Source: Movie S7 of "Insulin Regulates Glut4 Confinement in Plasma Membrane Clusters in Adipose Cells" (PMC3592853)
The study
The authors image the glucose transporter GLUT4 at the plasma membrane of isolated rat adipose (fat) cells, using TIRF and single-molecule (FPALM) microscopy, to learn how it is delivered, moves and is organised there, with and without insulin.

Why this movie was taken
It is one example of a single GLUT4 vesicle fusing with the plasma membrane. Live cells co-express HA-GLUT4-EOS (photoswitchable) and IRAP-pHluorin (pH-sensitive; brightens when the acidic vesicle interior is neutralised as the fusion pore opens). Before filming, 15-20 wide-field 405 nm pulses switched nearly all EOS to red, then 561 nm TIRF light bleached red EOS at the plasma membrane. Left panel: green, IRAP-pHluorin. Middle: red, activated GLUT4-EOS. Right: merge. The white circle marks the fusion site. Printed clock 0 to 66 s, 133 frames (about 0.5 s apart). Scale bar 2 µm. Whether this cell had insulin is not stated.

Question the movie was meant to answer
How do the green and red signals at and around the circled site change over time, and how do the two compare?

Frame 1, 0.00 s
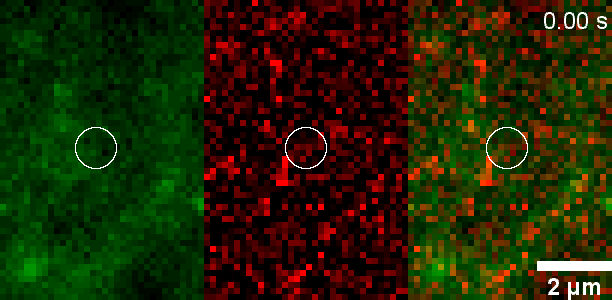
At the surface of a fat cell, GLUT4 controls how much glucose enters, and the cell adjusts that amount by moving transporters between internal vesicles and the plasma membrane. In other work, insulin speeds delivery of these vesicles, which dock beneath the membrane and fuse with it; the aminopeptidase IRAP travels in the same vesicles. The two tags report different steps. IRAP's pHluorin faces the acidic lumen, where it is quenched, so it should brighten when a fusion pore lets protons escape. The EOS on GLUT4 probably faces the cytosol and so should report the transporter's arrival and departure whatever the lumenal pH. Because activated GLUT4-EOS already at the surface was bleached, newly delivered transporter should stand out, and the movie can test whether it disperses into the membrane or stays clustered after fusion.

For now the circled site appears to be at rest before fusion. IRAP-pHluorin there is no brighter than its surroundings, so no open, neutralised vesicle is evident, while its faint, uneven signal elsewhere probably reflects IRAP already at the surface. GLUT4-EOS forms no distinct spot inside the circle. A few brighter pixels lie just outside its edge, but with a signal this noisy, one frame cannot identify them as a vesicle.

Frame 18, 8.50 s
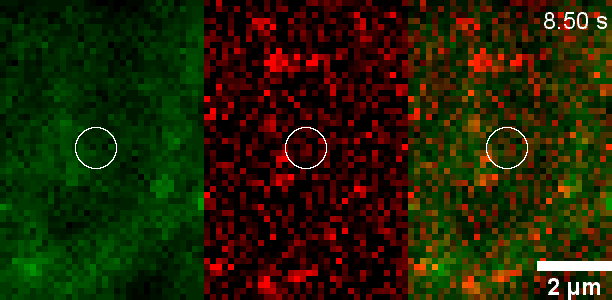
The circled site has not fused: over these 8.5 s IRAP-pHluorin there stays at the level of the surrounding membrane, and GLUT4-EOS shows only single-pixel flicker, with no vesicle settling in.

GLUT4 is present nearby, however. The bright pixels just outside the circle recur at nearly the same place, about 1.1 µm from its centre, so the earlier doubt can be relaxed: they probably mark a real GLUT4-containing structure held near the membrane. A second GLUT4-EOS patch, about 2.4 µm away, is already detectable in the first frames and becomes stronger by 8.0-8.5 s. It is therefore a lasting structure rather than a new arrival; it may have moved slightly closer to the membrane within the thin TIRF layer, or gained GLUT4. IRAP-pHluorin does not brighten with either structure, which fits closed, acidic vesicles or endosomes lying beneath the membrane, although IRAP could also be sparse there.

Elsewhere, a few IRAP-pHluorin patches stay in place, probably as surface clusters or neutral compartments just below.

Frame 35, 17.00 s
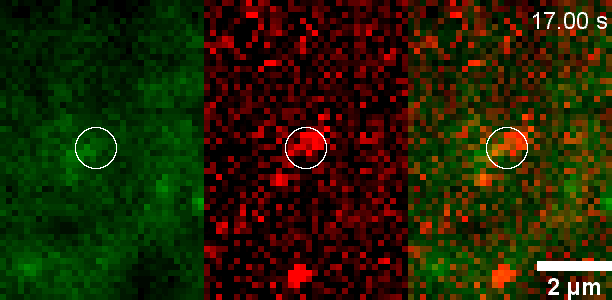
A GLUT4 vesicle has reached the circled site and is being held there. It can be followed in: a GLUT4-EOS spot is about 2.1 µm from the site at 13.0-13.5 s, 1.6 µm at 14.0 s, 1.1 µm at 14.5 s and 0.5 µm at 15.0 s, always on the same bearing, and is inside the circle from 15.5 s. This straight run at about 1 µm/s suits motor transport on a microtubule, and the sudden stop suits tethering. Such a run is unusual: in cultured 3T3-L1 adipocytes only 4 of 174 scored fusions followed a linear movement of about 1 µm, most vesicles seeming to approach from below (PMC3423385).

IRAP-pHluorin at the site steps up modestly with the vesicle, between 14.5 and 15.5 s, and holds that level through 17.0 s, so the vesicle probably carries IRAP. Incomplete acid quenching of pHluorin could give this weak signal, as could EOS that was not photoconverted. A first leak of protons cannot be excluded, but there is no flash and fusion is not shown.

The GLUT4 structure just outside the circle stays put, so it is not the source. A more distant GLUT4 spot, about 3.4 µm away, also strengthens and persists without matching IRAP-pHluorin brightening, probably another closed compartment.

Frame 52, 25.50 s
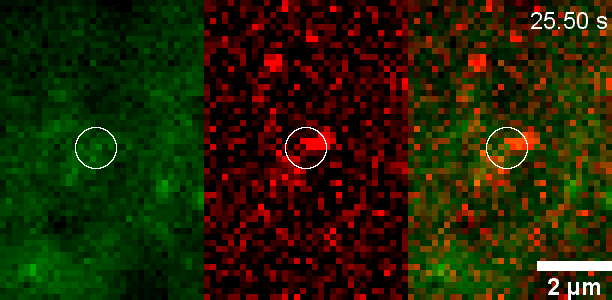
The GLUT4 vesicle remains held at the circled site, apparently tethered or docked but not fused. Its GLUT4-EOS stays concentrated there for the whole 8.5 s. IRAP-pHluorin keeps the weak extra signal that appeared with the vesicle, clearly above the level before arrival, but it neither grows nor flashes. The signal thus belongs to the held vesicle and is not background; a steady level is better explained by residual lumenal pHluorin, or by unconverted EOS, than by a progressive proton leak. The lumen is probably still acidic and sealed. In other work, insulin regulates the halting, tethering and fusion of these vesicles (PMC10600063).

The GLUT4 signal reaches across more of the site at 18.5-22.0 s, sometimes as two joined peaks, then is mostly confined to one side by 24.0-25.5 s and is somewhat weaker. The carrier may have been elongated or shifted slightly on its tether, or some EOS bleached; without an IRAP-pHluorin flash, this is not good evidence of release into the membrane.

Other carriers turn over meanwhile. The GLUT4 spot about 3.4 µm away is still present at 22.5 s and gone by 23.0 s without an IRAP-pHluorin flash; so abrupt a loss suggests movement out of the TIRF layer rather than gradual bleaching. The long-standing patch about 2.4 µm away on the opposite side strengthens at 21.0 s and then fluctuates.

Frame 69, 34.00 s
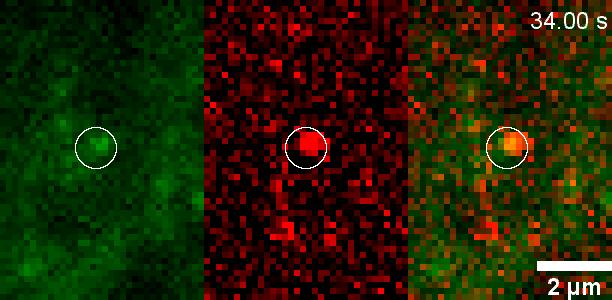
The tethered GLUT4 vesicle appears to be opening its fusion pore. At 34.0 s IRAP-pHluorin forms a compact spot inside the circle, overlapping the GLUT4-EOS and rising above the weak, steady signal the site has had since the vesicle arrived. That level is unchanged through 33.5 s, so protons probably began to escape within about half a second, 18-19 s after arrival. The rise is still modest, so it must persist or grow to confirm fusion.

The GLUT4 signal changed first. It lay toward the circle's edge, and was at its weakest, around 27.5-29.0 s, then became more compact and central by 32.5 s, without becoming brighter than when the vesicle first arrived. Since EOS probably faces the cytosol, loss of acid should not cause this; the vesicle probably shifted or rounded up on its tether, and may have been drawn closer to the membrane, as expected if SNARE proteins pull the membranes together. A second carrier joining it is possible.

GLUT4 has not yet dispersed. Streaks of GLUT4 1-2 µm away, some of them at the long-standing structure outside the circle, show no matching IRAP-pHluorin flash.

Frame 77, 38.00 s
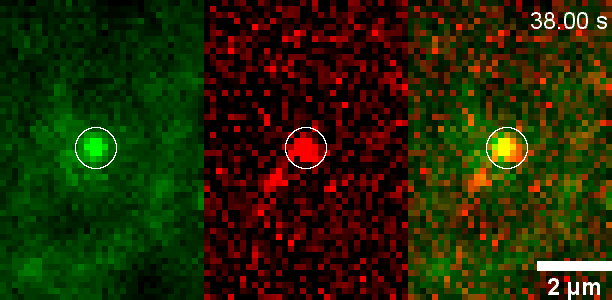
The vesicle has now opened to the cell exterior, confirming the earlier tentative reading. IRAP-pHluorin at the circled site jumps from modest at 34.0 s to strong by 34.5 s and stays bright through 38.0 s, so the pore probably opened and the lumen neutralised within about half a second.

IRAP begins to escape soon afterwards. At 34.5-35.5 s its signal is confined to the circle; from 36.0 s a halo extends to about 1 µm, mostly on one side, and it grows by 38.0 s. This is expected if IRAP diffuses out through the neck into the plasma membrane. Much of it still remains in the centre after 4 s, so escape is slow, perhaps because the neck is narrow or some cargo is held.

GLUT4 has not visibly left with IRAP. GLUT4-EOS remains compact, shifts slightly toward the IRAP-pHluorin spot and is clearly stronger by 38.0 s than at 34.0 s. Pore opening should not brighten cytosolic EOS, so the vesicle has probably flattened toward the membrane, deeper into the TIRF field, or further GLUT4 has joined it. Display saturation could hide a small loss. In other adipocyte work, retention of GLUT4 at the fusion site is one of two outcomes, the other being release (PMC10600063); it is too early to tell which applies here. The GLUT4 streak about 1 µm away lies at the long-standing structure, so it need not have come from the vesicle.

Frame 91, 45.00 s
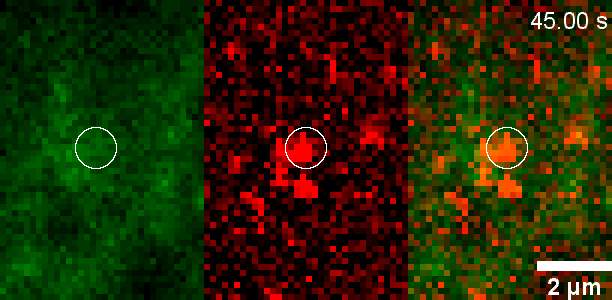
The two cargoes now leave the vesicle on different timetables. IRAP goes first: its central signal is still bright at 39.0 s, falls steeply to 41.0 s, and by 42.5 s is down to a faint remainder, no stronger than the docked vesicle's before fusion (the whole-field dimming at 41.5 s makes that frame unreliable). The one-sided halo is strongest at about 39-41 s and then fades, as expected if IRAP diffuses into and is diluted in the plasma membrane. Pore closure with reacidification, or bleaching, may contribute to the central loss but would not make a halo.

GLUT4 follows later and more slowly. GLUT4-EOS in the circle is strongest at about 39-44 s, then from 41.0 s it also spreads beyond the edge; by 43 s about half of the local GLUT4 signal lies outside. A broad lobe joins the site at 42.5-43.5 s, on the side where the older GLUT4 structure lay, and separate patches lie about 1 µm away at 44.0-45.0 s. These have no matching IRAP-pHluorin.

GLUT4 may therefore be entering the membrane as a few groups of molecules about 7 s after the pore opened. A carrier merging with the site, or the older structure brightening, could also contribute, since total GLUT4 signal rises as well. A strong core stays at the site, so release is only partial.

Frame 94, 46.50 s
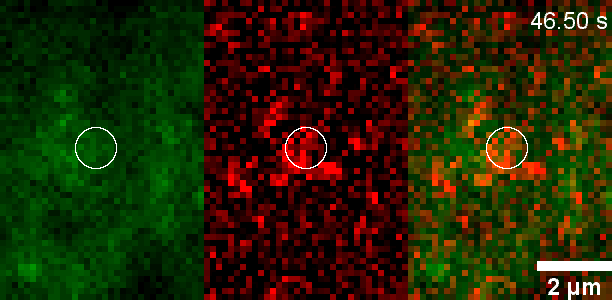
The GLUT4 core left at the fusion site is thinning while GLUT4 remains spread around it. GLUT4-EOS is still compact and strong inside the circle at 45.5 s, weaker and patchy at 46.0 s, and mostly dim by 46.5 s, whereas the signal just outside the circle does not fall. Bleaching alone would dim both, so some GLUT4 has probably moved outward in the membrane, although part of the core could have withdrawn from the TIRF layer. IRAP-pHluorin shows only its faint, declining remainder, with no new flash.

One outlying GLUT4 patch can be followed from frame to frame. It lies about 1.1 µm from the site's centre at 45.0 s, comes in to about 0.8 µm by 45.5 s and then creeps around the edge at 46.0-46.5 s, in steps of roughly 0.3 µm per half second and at nearly constant brightness. Such short steps suit a small group of transporters diffusing near the site, or a loosely held small carrier; its origin in the fused vesicle is likely from its timing but was not seen directly.

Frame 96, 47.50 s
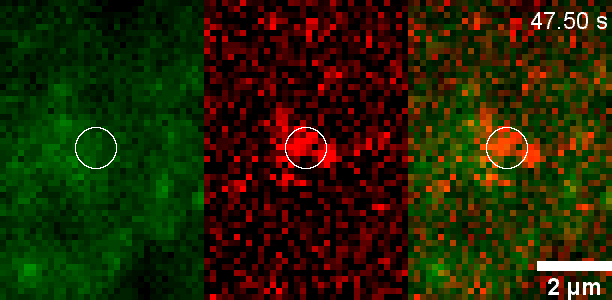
GLUT4 is still shared between the fusion site and its surroundings. GLUT4-EOS is patchy inside the circle at 47.0 s, with its strongest patches just outside the edge on two sides, but by 47.5 s it is again strong within the circle. The loss of the core was therefore brief; yet at 47.5 s about half of the local GLUT4 signal still lies outside, so the spread itself has not reversed.

Part of the regain has a visible source. The patch that has been creeping around the edge moves in from about 0.9 to 0.6 µm from the centre and touches the circle. A few transporter groups wandering beside the site could rejoin it in this way, whereas molecules already diluted in the membrane could not regather within half a second. Movement of the core toward the membrane, or blinking of a few EOS molecules, could supply the rest.

IRAP-pHluorin keeps only a faint, fading excess, so the returning GLUT4 brings no sign of a second fusion.

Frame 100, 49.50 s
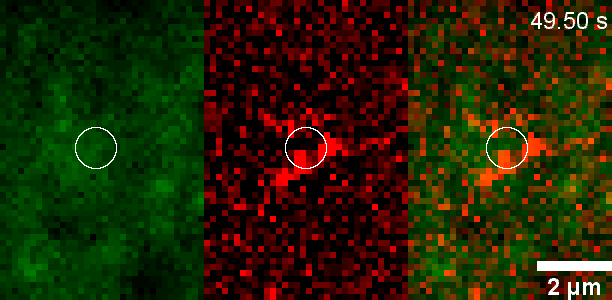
The GLUT4 around the fusion site is at its most spread out, lying along a few paths. At 48.0-48.5 s the middle of the GLUT4-EOS spot dims, leaving patches on opposite sides, one with an arm reaching about 1 µm outward. By 49.0 s arms point in roughly three directions, and by 49.5 s much of the circle is dim, with strong GLUT4 left mainly along two edges and just beyond them; roughly two-thirds of the local signal now lies outside the circle.

Many freely diffusing molecules should give a smooth, fading halo. A few transporters or small clusters moving apart in the membrane would instead look patchy, as here, and the patch followed along the edge keeps its brightness as it continues around. A compartment stretching into tubules could look the same, and passing carriers could contribute; one arm also points to the older GLUT4 structure.

Signal dims in the centre while remaining strong nearby, so lateral redistribution is more likely than movement away from the membrane. The IRAP-pHluorin remainder shows no new flash.

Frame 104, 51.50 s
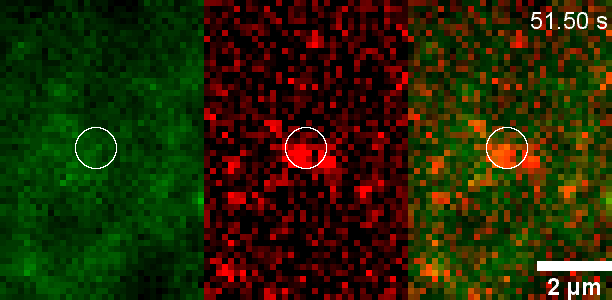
GLUT4 partly regathers at the fusion site, but does not return to one compact spot. By 50.0 s GLUT4-EOS is again concentrated in one half of the circle, and it stays so at 50.5 s, while the signal outside falls to less than half of what it was at 49.5 s. It becomes patchy around a dim middle at 51.0 s, then regains a strong core with a short extension past the edge at 51.5 s, when nearly half of the local signal is outside again.

This exchange between core and surroundings within a second suggests that some GLUT4 is loosely held at the site while other groups move in and out of it. An anchored compartment changing shape is possible, and camera noise and EOS blinking may exaggerate each swing. A GLUT4 patch about 1.2 µm away fades between 50.0 and 51.5 s; it sits where the older structure has been since the start, so it need not be GLUT4 from the vesicle.

IRAP-pHluorin keeps a faint excess without a second flash, so a GLUT4 core has now outlasted the loss of most IRAP by about 9 s.

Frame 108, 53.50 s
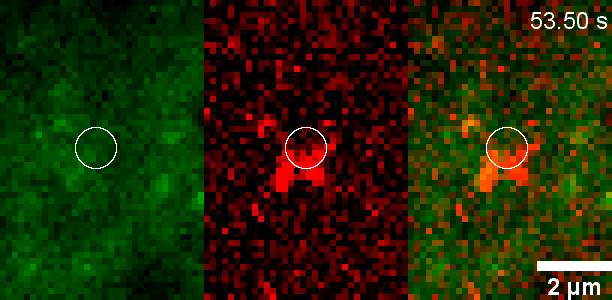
GLUT4 is leaving the middle of the fusion site again, mainly to one side, as two short arms that still join at the site. GLUT4-EOS splits around a dim middle at 52.0 s. By 52.5 s a lobe forms just beyond the circle's edge, and by 53.0-53.5 s two arms straddle that side, the longer ending about 1.2 µm from the site's centre, while the opposite half of the circle is dim. The longer arm persists for three frames in the same direction, so it is more than flicker. It ends where a GLUT4 structure has been since before the vesicle came, so vesicle GLUT4 may be reaching that structure, or the structure itself may be brightening.

The total GLUT4 signal is stronger at 53.5 s than at 52.0 s. Spreading out of a display-saturated core would reveal some of this; carriers joining, or membrane moving closer to the coverslip, could supply the rest. The arms could be tubules of a retained compartment or groups of transporters moving along the membrane, which the frames cannot separate. IRAP-pHluorin is now close to the level of its surroundings, with no sign of fusion.

A separate GLUT4 patch about 1.3 µm away on another side appears at 52.0 s and stays in place through 53.5 s.

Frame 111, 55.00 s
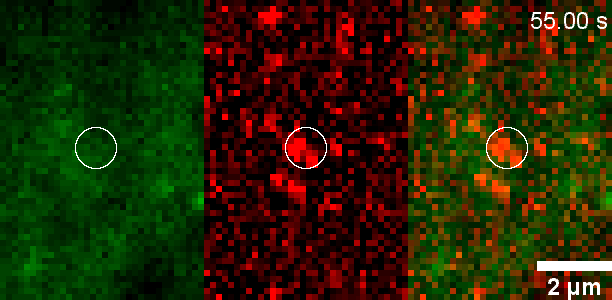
GLUT4 beside the fusion site gathers into one extension, which then appears to part from the core held at the site. The two arms of 53.5 s give way to a single GLUT4-EOS tail by 54.0 s. It is still joined to the site at 54.5 s and reaches about 1.2 µm from the circle's centre. At 55.0 s a dim gap divides a compact spot inside the circle from a weaker, elongated piece about 1 µm away, and the core has moved back toward the centre.

In the plasma membrane, this could be one group of transporters separating from a cluster that stays. Fission of a tubule from a compartment below the surface, perhaps for retrieval, could look alike. One frame cannot prove a cut: the connecting piece may have dipped out of the TIRF layer, or two neighbouring structures may simply have been resolved, since an older GLUT4 structure lies on that side and earlier splits here closed within a second.

IRAP-pHluorin stays near background, so there is no sign of a second fusion.

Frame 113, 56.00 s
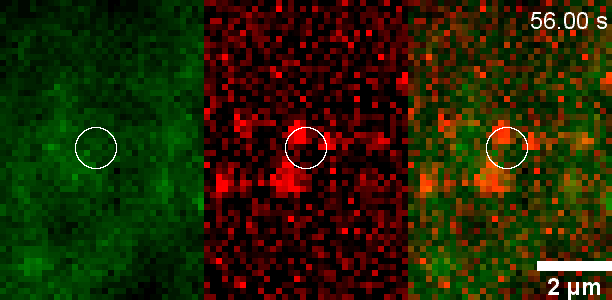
GLUT4 now lies less in the fusion site and more in the neighbouring piece, so that piece has not been carried away. At 55.5 s GLUT4-EOS is still strong inside the circle, with a short extension nearly bridging the gap to the outer piece. By 56.0 s the middle of the circle is dim, leaving a small patch at the far edge and a weaker one at the side, while the outer piece has become larger and brighter, reaching back to the circle's edge.

The outer piece stays about 1 µm from the site's centre instead of departing, so the parting suggested at 55.0 s was not the start of removal. It sits at the place of the older GLUT4 structure, so transporters from the site may be collecting in an existing cluster; in the same way, GLUT4 may be flowing along a thin connection, or the outer part may be moving closer to the membrane as the core shifts to the far edge. Another GLUT4 patch, about 2.4 µm from the site, strengthens from 55.5 s and is probably another carrier.

IRAP-pHluorin remains near background, so none of this shows a new fusion.

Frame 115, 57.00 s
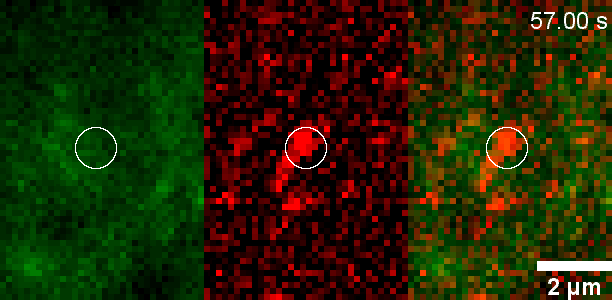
The GLUT4 core has returned to the fusion site, so the outward shift at 56.0 s did not last. At 56.5 s GLUT4-EOS still leaves the middle of the circle dim, lying along one edge and in the outer piece, which has narrowed and stretched. By 57.0 s it forms a strong, compact core inside the circle, joined to a thin tail ending about 1.3 µm from the site's centre, and much less of the local GLUT4 signal lies outside.

The core at the edge needed to move only about 0.3 µm to come back inside, so a loosely held cluster or compartment that wanders over the site is enough to explain the dim centre followed by a bright core. A flexible tubule, its membrane moving in and out of the TIRF layer, is an alternative that also accounts for the tail. A small GLUT4 patch just beyond the tail, about 1.5 µm out, may be a piece leaving the site or another carrier; one frame cannot decide.

The possible incoming carrier weakens without visibly reaching the site. IRAP-pHluorin stays near background, so the renewed GLUT4 signal is not accompanied by detectable fusion.

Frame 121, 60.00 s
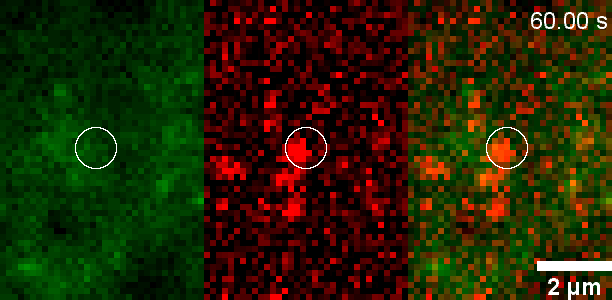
The GLUT4 that had spread around the fusion site has largely faded, leaving a smaller core that is in a steadier phase. GLUT4-EOS just outside the circle stays at well under half of its level at 42-54 s, and the signal inside is lower than at its peak around 42 s. Dilution of released transporter into the membrane, bleaching and withdrawal from the TIRF layer could each account for part of this loss.

The core itself is strong in every frame from 57.0 to 60.0 s. It drifts about 0.5 µm to straddle the circle's edge by 58.5-59.0 s, then moves partly back by 60.0 s. This small, reversing movement fits a loosely tethered cluster or compartment better than directed transport.

The GLUT4 patch about 1.5 µm away is more than a single-frame event: it persists throughout, at about 1.4-1.8 µm. The tail toward it is lost at 58.0 s, and patchy GLUT4 lies between the two again by 59.5-60.0 s, either a thin link or small groups of transporters between two separate structures.

IRAP-pHluorin stays near background, so a GLUT4 core has now outlasted the loss of most IRAP by over 17 s. Another GLUT4 patch about 2 µm away strengthens without an IRAP-pHluorin flash, probably a closed carrier.

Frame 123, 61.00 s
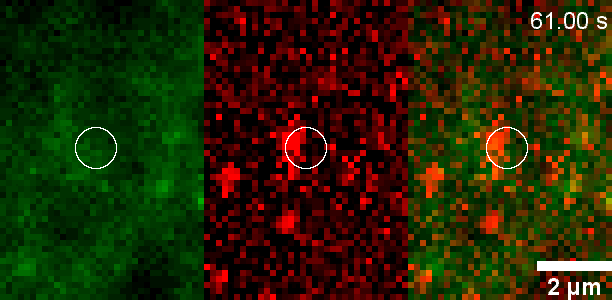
The GLUT4 core at the fusion site is staying put while a neighbouring GLUT4 structure moves away. The patch that sat about 1.6 µm from the site's centre at 60.0 s is at about 1.9 µm by 60.5 s and 2.1 µm by 61.0 s, and the patchy GLUT4-EOS between them has largely cleared. It has thus drifted outward from about 1.4 µm since 57.0 s. A group of transporters moving off in the membrane, or a separate carrier, would explain it, although a thin link below the detection limit or outside the TIRF layer could remain.

The retained GLUT4 core shifts a different way and becomes elongated along one edge of the circle, with a short tail at 61.0 s. The differing movements rule out simple drift of the cell and fit a core still loosely anchored.

IRAP-pHluorin stays near background, so neither the core nor the departing patch shows a new fusion.

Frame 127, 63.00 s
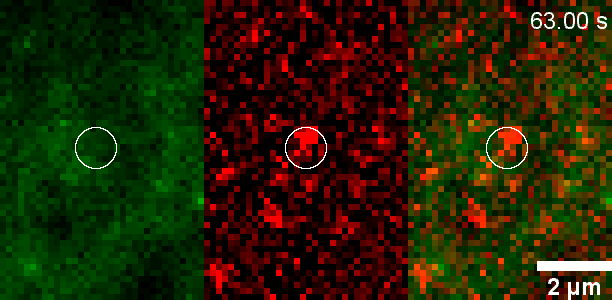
The GLUT4 core at the fusion site is still anchored and has drawn back into the circle after its sideways excursion. GLUT4-EOS loses its short tail and becomes compact by 61.5 s. It stays strong through 62.5 s, then is somewhat smaller and has slid about 0.3 µm along the circle's inner edge by 63.0 s. Such wandering within the site fits a loose tether.

The neighbouring GLUT4 structure that was moving away has not gone much farther. It changes in strength and shape but remains 2.0-2.3 µm from the site, so its outward drift has stopped for now.

Another GLUT4 patch appears about 1 µm from the site's centre at 62.0-62.5 s and fades by 63.0 s, near the place of the older structure. It could be that structure fluctuating, a passing carrier or a few transporters from the core; no transfer of cargo is evident.

IRAP-pHluorin stays near background, so the GLUT4 core has outlasted the loss of most IRAP by about 20 s without a second detectable fusion.

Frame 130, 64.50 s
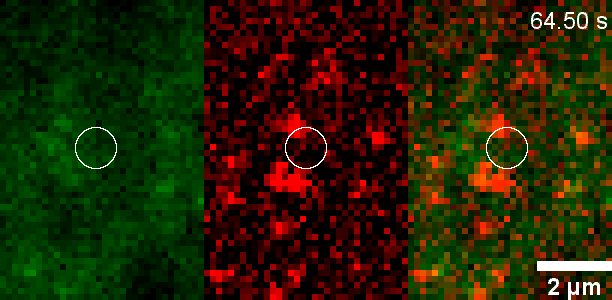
The GLUT4 core is leaving the fusion site, while a second GLUT4 patch builds up beside it. The compact GLUT4-EOS patch appears about 1 µm from the site's centre at 63.5 s, when the core is still strong and has not dimmed, so it is not simply core material seen moving out. By 64.0 s the core has shifted sideways and lengthened, nearly joining that patch. At 64.5 s the middle of the circle is almost empty: the outer patch is larger, and the core now sits at the opposite edge, about 0.5 µm from the centre and about as bright as before.

Because the core keeps its brightness as it shifts, movement of a whole cluster or compartment explains the empty centre better than membrane draining into the other patch. The second patch lies where the older GLUT4 structure has been, so that structure may have brightened, moved closer to the membrane or taken in another carrier. Division of one compartment remains possible. The 56.0 s episode looked similar and reversed within a second, so this is not yet a departure.

The neighbouring GLUT4 structure remains roughly 2 µm away. IRAP-pHluorin stays near background, so the rearrangement involves no detectable new fusion.

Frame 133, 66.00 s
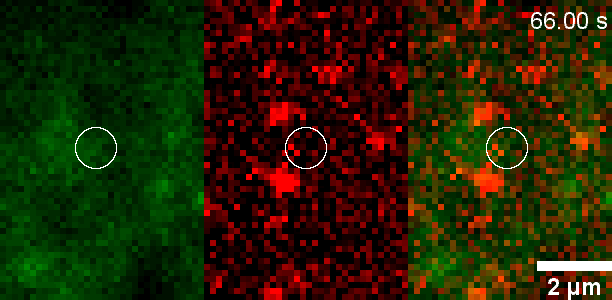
The GLUT4 core has now left the fusion site. GLUT4-EOS inside the circle is reduced to a few scattered pixels from 64.5 to 66.0 s, longer than the brief dim-centred swings after fusion. The core moves steadily outward, from about 0.5 µm from the site's centre at 64.5 s to 0.9 µm at 65.0 s and 1.2 µm at 66.0 s, and it stays compact without losing brightness. The other patch stays near 1 µm, where GLUT4 has been seen since before the vesicle arrived.

The last of the GLUT4 thus goes as one intact group, either a membrane cluster drifting off or a small compartment being moved, rather than dissolving in place. No bridge joins the two patches, so nothing shows that one divided to give both. With the recording ending here, a later return cannot be excluded.

IRAP-pHluorin stays near background, so no second fusion is evident. Overall, IRAP flashed and mostly left the site within about 8 s of pore opening, partly as a visible halo. GLUT4 began to spread about 7 s after the pore opened, stayed spread as moving patches for over 10 s, and kept a shrinking core at the site until 64.5 s.

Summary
Fat cells raise glucose uptake by bringing GLUT4 vesicles to the plasma membrane and fusing them with it. In this movie, a GLUT4-EOS vesicle runs straight to the circled site at about 1 µm/s, arrives by 15.5 s and is held there for 18-19 s. A weak, steady IRAP-pHluorin signal arrives with it, but there is no flash until 34.0-34.5 s, when IRAP-pHluorin brightens within about half a second, as expected when a fusion pore opens and the acidic lumen is neutralised.

IRAP then spreads as a one-sided halo from 36.0 s, and its central signal falls steeply from 39 to 41 s, leaving a faint remainder that fades over about 10 s. GLUT4-EOS at the site first strengthens, probably as the vesicle flattens toward the membrane or as more GLUT4 joins. From 41 s it also spreads beyond the circle, and until about 54 s roughly half of the local signal lies outside it, as moving patches. By 57-60 s most of this spread signal has faded and a smaller core wanders over the site. The core leaves as one compact spot at 64.5-66.0 s. Other GLUT4 carriers come and go without matching IRAP-pHluorin flashes.

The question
IRAP-pHluorin gives a small step at arrival (15.5 s), a single flash (34.5-39 s), a halo (36-45 s) and a loss of most signal by 42.5 s. GLUT4-EOS arrives with that step, overlaps the flash, is strongest at the site at about 39-44 s, spreads outward from 41 s, and leaves a core until 64 s. Thus both cargoes disperse, but GLUT4 later, more slowly and as discrete patches.

The comparison of timing is clear. Why they differ is not: IRAP may diffuse out while GLUT4 is held in a cluster, or part of the vesicle may reseal and reacidify. The event is not simple retention: in the same study's retention example (Movie S8), GLUT4 stays compact at the site for 20 s after a flash of about 1 s. Display saturation, noise, and a GLUT4 structure about 1.1 µm away that predates the vesicle limit how much spread can be assigned to this vesicle.

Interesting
1. The flash lasts several seconds although the halo starts after about 1.5 s, so IRAP leaves slowly. A narrow or flickering fusion neck could delay both cargoes. Confidence is moderate for slow escape and low for the cause. Switching external pH during the flash would show whether the pore stays open.

2. GLUT4 starts to spread about 5 s after IRAP, so the cargoes may be sorted at the neck or GLUT4 held in a cluster. I am confident of the delay, from one event, but not of its cause. In other work fusion with retention dominates without insulin, and insulin strongly favours release (PMC10600063); aligning many events with and without insulin would test whether this delay is regulated.

3. The spread GLUT4 moves as a few patches. One keeps nearly constant brightness while it travels around the site for about 5 s, and the final core leaves intact. They could be clusters of transporters diffusing in the membrane, or small carriers or tubules just below it. Confidence is moderate that they are discrete units and low for what they are. Labelling surface HA during the spread would show whether this GLUT4 is exposed, and clathrin or endosome markers would test the alternatives.

